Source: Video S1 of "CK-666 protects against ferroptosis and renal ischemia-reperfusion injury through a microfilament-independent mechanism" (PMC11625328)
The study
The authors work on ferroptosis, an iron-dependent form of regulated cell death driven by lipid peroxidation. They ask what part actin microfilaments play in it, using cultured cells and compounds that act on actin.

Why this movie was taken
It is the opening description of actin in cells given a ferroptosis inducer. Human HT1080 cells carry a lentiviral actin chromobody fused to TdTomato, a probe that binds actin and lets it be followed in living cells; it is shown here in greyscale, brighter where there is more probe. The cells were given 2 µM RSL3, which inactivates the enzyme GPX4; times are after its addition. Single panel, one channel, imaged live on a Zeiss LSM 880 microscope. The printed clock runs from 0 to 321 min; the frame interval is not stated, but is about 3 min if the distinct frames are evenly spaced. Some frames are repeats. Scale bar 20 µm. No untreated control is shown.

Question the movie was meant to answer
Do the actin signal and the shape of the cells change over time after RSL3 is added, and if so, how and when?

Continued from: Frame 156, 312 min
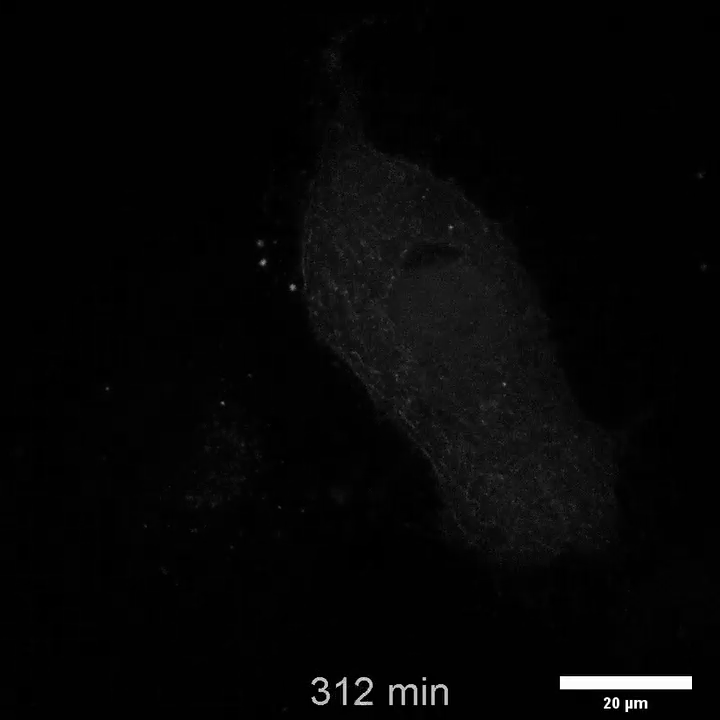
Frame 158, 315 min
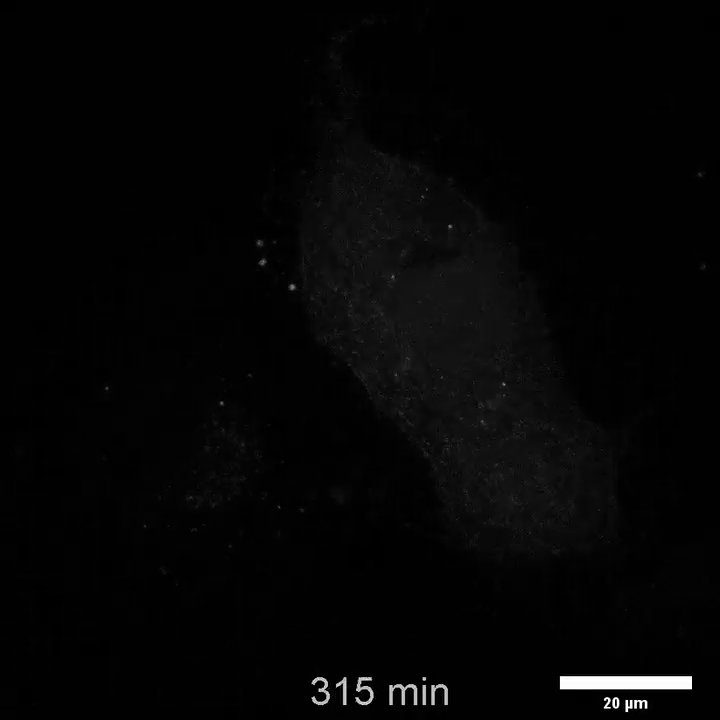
The right-hand cell keeps losing chromobody through its failed membrane. Both the haze and the filament signal are fainter than at 312 min, while the debris beside it stays about as bright, so bleaching is still a poor explanation. The nucleus is now a smooth area at least as bright as the cytoplasm between specks, which supports the idea that probe has entered it. The cytoplasm is probably emptying faster, with the nucleus releasing its share more slowly.

The probe-free cap beside the nucleus is narrower and less sharply bounded, so the compartment may be shrinking or starting to admit probe, although faint signal and compression blur its edge.

The thin filaments along the former contact side have broken into fainter fragments and dots. Actin may be depolymerising, or bound probe may be detaching and washing out. The cell's outline and apical tether persist, so the leaking cell still neither balloons nor collapses.

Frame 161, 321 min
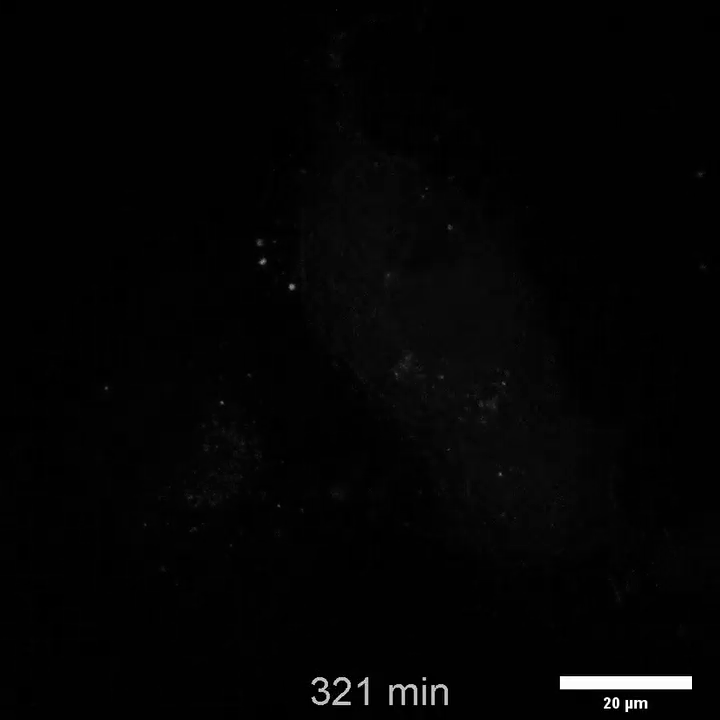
The right-hand cell empties most of its remaining chromobody by 321 min, nearly completing the membrane failure that began at about 300-303 min. Its signal drops steeply by 318 min and again by 321 min, to less than a fifth of its cytoplasmic level at 297 min, while the debris beside it stays bright. The fine cytoplasmic specks and edge fragments mostly go too, so the filament-associated probe has detached or its filaments have broken down; signal loss alone cannot tell which.

The nucleus stays slightly brighter than most of the cytoplasm, supporting slower release from it. Two clusters of bright specks persist just beside it, resembling the left-hand cell's residue. They are probably probe held in lysosomes or other vesicles, or in insoluble aggregates, unmasked as the haze clears. Meanwhile the dim, fibrous edge of what is probably another cell moves in beside it from about 318 min, suggesting that not every cell nearby has stopped moving.

The outline blurs but neither collapses nor balloons. Both cells therefore lost ruffles, compacted and reorganised actin before leaking, 50-60 min apart; without an untreated control, the movie cannot show that the actin changes drive death.

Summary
HT1080 cells stay spread by balancing actin-driven protrusion against tension and adhesion. RSL3 inactivates GPX4, so lipid peroxides should accumulate until the plasma membrane fails; the movie shows actin, not peroxidation. Until about 150 min, two touching cells ruffled, protruded and retracted much as motile cells do, while stress fibres and side bundles faded. From about 162-189 min, the left-hand cell and then the right-hand cell lost dorsal curls, leaving a grainy haze and fainter lamellae. By 237 min both were compact and smooth-edged, with lines along their margins that could be actin bundles or membrane folds, and retraction fibres outside them. The left-hand nucleus began admitting chromobody from about 243 min, and that cell lost about four-fifths of its probe by 258 min. The right-hand cell held its probe about 50 min longer, filled with actin specks by 297 min, then leaked from about 300-303 to beyond 321 min. Little but specks beside both nuclei remained as the clock ran on to 408 min. Abrupt, cell-by-cell loss fits membrane failure. Neither cell visibly ballooned in this optical plane, although ferroptotic macrophages can (PMC10987646).

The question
The movie answers the descriptive question clearly for these two cells, but only partly for RSL3's effect. Actin signal and shape both change. Bright ruffles and curls (0 and 69 min) give way to haze around thicker-looking bodies (195 min), then compact bodies with marginal lines (237-252 min), then probe loss (252-258 and 303-321 min). Both cells also dim gradually and in parallel from 195 to 246 min, which points to a shared cause such as bleaching or focus rather than leakage. After leakage, lost signal cannot be read as lost filaments, because bound probe can detach and escape. With two cells, one plane and no untreated control, the movie cannot show that RSL3 caused the early changes, or that actin changes drive death.

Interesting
First, the left-hand cell led both curl loss and leakage, despite a shared contact. Curl loss may mark progress toward rupture, with timing set by each cell's antioxidant reserve. Confidence is low with two cells. Tracking many cells with a lipid-peroxidation sensor and a death dye, with and without ferrostatin-1, would test this.

Second, actin specks filled the right-hand cell at 291-297 min, just before leakage. Calcium entry could be the trigger, since it moves actin from cortex to cell interior in many mammalian cells, but that response reverses within about five minutes (PMC5140269) and these specks lasted longer, so calcium would have to stay high. The specks are clear; their cause is a guess, and focus may contribute. Z-stacks, a calcium indicator and calcium-free medium would help.

Third, both nuclei lost their shadow around the time of leakage. The left-hand nucleus gained signal several minutes before its cytoplasm emptied steeply; the right-hand one filled as leakage began, at about 303-309 min. Probe probably entered through a failing nuclear barrier, and nuclear rupture is reported in HT1080 cells after RSL3 (PMC12727941). Confidence is moderate; out-of-focus haze is an alternative. A nuclear-import reporter and a lamin marker, imaged in z-stacks, could separate these.

